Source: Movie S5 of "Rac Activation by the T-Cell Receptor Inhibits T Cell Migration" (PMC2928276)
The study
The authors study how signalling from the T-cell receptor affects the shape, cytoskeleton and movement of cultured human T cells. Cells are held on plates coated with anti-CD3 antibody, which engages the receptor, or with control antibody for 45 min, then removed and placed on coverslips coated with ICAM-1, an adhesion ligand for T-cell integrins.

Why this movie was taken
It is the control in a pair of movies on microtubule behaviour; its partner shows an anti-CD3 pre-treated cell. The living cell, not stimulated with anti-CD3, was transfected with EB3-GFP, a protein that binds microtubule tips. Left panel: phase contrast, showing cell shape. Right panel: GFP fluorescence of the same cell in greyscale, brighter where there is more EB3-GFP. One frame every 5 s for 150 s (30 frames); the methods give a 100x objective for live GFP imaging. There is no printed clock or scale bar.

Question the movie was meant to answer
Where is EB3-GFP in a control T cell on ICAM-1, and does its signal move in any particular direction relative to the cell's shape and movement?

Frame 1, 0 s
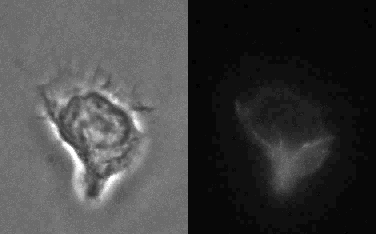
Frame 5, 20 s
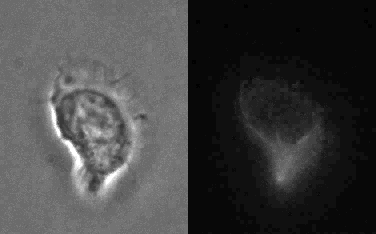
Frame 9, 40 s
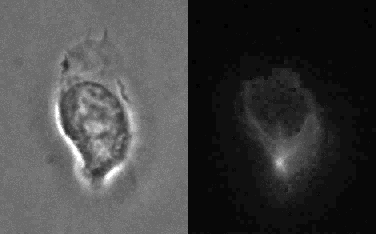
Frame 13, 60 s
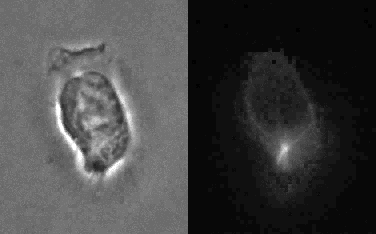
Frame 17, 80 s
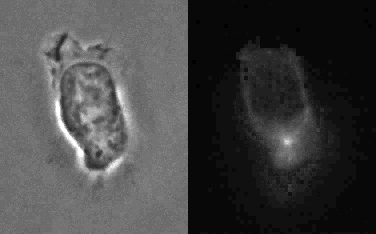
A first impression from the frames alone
EB3-GFP reaches the edge of the retracting flank lobe but not the edge of the advancing front. Seen: from 0 to 15 s EB3-GFP fills the low-contrast flank lobe and outlines its margin with an oblique streak, while the spiky front fringe is nearly empty. At 90-95 s the new leading lobe is also empty. Inference: thinness alone may not explain missing EB3 at the front. Microtubules may persist in retracting membrane or be held out of actin-rich protrusions by retrograde flow. The flank lobe also lies closer to the centrosome and may be thicker than it looks, so position and volume remain alternatives.

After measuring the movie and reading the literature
Front emptiness is largely a video-compression artefact
A microtubule-tip protein does fill one small withdrawing side lobe near the back of one crawling T cell, but the "empty" later front lobes are mostly places where the compressed movie stopped refreshing, so no link between retraction and the protein is shown.

The test that would decide this, EB3 relative to cell volume in protruding and retracting lobes at matched distances from the centrosome, cannot be run: the movie shows one cell, one retracting lobe and no volume, tubulin or actin label.

A migrating T cell carries its centrosome and most microtubules behind the nucleus and pushes out an actin-rich front. The first reader saw EB3-GFP, which marks growing microtubule tips, reach the edge of a withdrawing side lobe but not the advancing front.

The side lobe is real (1 of 1). In frame 1 it averages 59 grey units against 28 over the nucleus, 16 in the front fringe and 15 in haze outside. Streaks line its edges, and it withdraws 7-9 pixels in 20 s. Stale pixels do not explain it.

The empty front is unreliable after frame 1. In frames 2-8, 98-99% of front GFP pixels repeat the frame before while phase changes; at 90-95 s, 74% of the lobe box has not changed since frame 1. As blocks refresh, the lobe rises from 11 to 35, though some of that could be real entry. Figure 5C, from 130 s of this cell, shows weak EB3 signal in the lobe and tips at its base.

What remains is frame 1. The flank is the part nearest the rear hub; the fringe is about twice as far, beyond the nucleus. Against a simple distance account, the flank is brighter than forward sectors at equal distance (about 60 v 37-44). Forward sectors cross the nucleus, and plain GFP, a fair guide to volume, is dim in the fronts of 2 of 2 polarised control cells in Figure S2A (by eye). I infer that nucleus, distance and thinness explain frame 1, perhaps with known actin-based exclusion; the cause is untested.

Movie S6 was the only other EB3 cell. EB3 reaches its thin margins, so thinness does not always hide it. Retracting margins there were slightly dimmer than advancing ones after adjusting for distance (-0.9 to -2.1 units). This speaks against retention in retracting membrane, but weakly: the cell is CD3-treated and unpolarised, and edges were drawn from EB3 itself.

The paper reports uropod-enriched EB3 with tips moving forward and actin-rich fronts with little tubulin, but not the flank lobe. The nearest opened study, PMC7265309, quantified rear-v-front EB3 in dendritic cells. What is new is one unreported 20-s event. I judge it ordinary polarity exaggerated by compression.

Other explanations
1. Actin flow or myosin keeps microtubules sparse at the front. For: frame-1 fringe; reviewed for neutrophils (PMC7900162). Against: tips reach the lobe base in Fig 5C; no actin or tubulin label. About 35% as a contributor (not exclusive); untested here and already known.
2. EB3 or microtubules specifically retained in retracting membrane. For: 1 of 1 flank lobe stays filled and edged while withdrawing for 20 s. Against: nearest part to the hub, no stationary lobe at equal distance; in S6 retracting margins are slightly dimmer, residual -2.1 [-2.8,-1.5], -0.9 [-1.8,-0.05], -1.6 [-2.6,-0.7] at three thresholds. That test has the edge defined from EB3 itself and uses an unpolarised cell, so it is weak. About 4%.
3. Volume only. For: plain GFP dim at the front in Fig S2A. Against as the whole story: flank streaks look filamentous. Contributor about 60% (not exclusive).
4. Whole contrast is compression. Against: frame 1 flank 59 v fringe 16 has no earlier frame to copy; 10% of flank pixels stale by frame 5. About 3%.

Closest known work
Nearest opened: PMC7265309, Kopf 2020. Dendritic cells: tubulin highest in the trailing edge, few microtubules towards the front; rear-v-front enrichment of non-filamentous EB3-mCherry and Lfc-GFP quantified (n=16 cells). Same: rear bias. Differs: cell type, confinement; the retracting-protrusion patch is Lfc, and microtubules shrink more at the retracting rear.
PMC2928276 (source, opened): same cell, rear-enriched EB3 reported.
PMC7900162 (review, opened): array towards uropod, few filaments to the leading edge, actin/myosin-dependent exclusion from the lamellipodium (cites Eddy 2002; lists Ratner 1997; originals not opened).
PMC2808253 (opened): T cells, microtubules mostly in the uropod; no EB3 in the passages returned.
Left as new: one unreported 20-s EB3-filled retracting flank lobe, with no established meaning.

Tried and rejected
Whole contrast as compression: rejected for frame 1 and for the flank, accepted for most of the later front. Distance alone: rejected, flank brighter than forward sectors at equal distance. Retracting margins brighter in S6: came out the other way, slightly dimmer (edge taken from EB3 itself, fixed hub position). Saturation: GFP maximum 231, none; bleaching: mean rises from 17.1 to 19.8. Panel alignment: flank margins agree with a 188-px offset to within a few pixels. The late-lobe profile failed in a check and was rerun in a check. S7 viewed but Rac1-L61 is not a volume marker. The figure images could only be judged by eye.

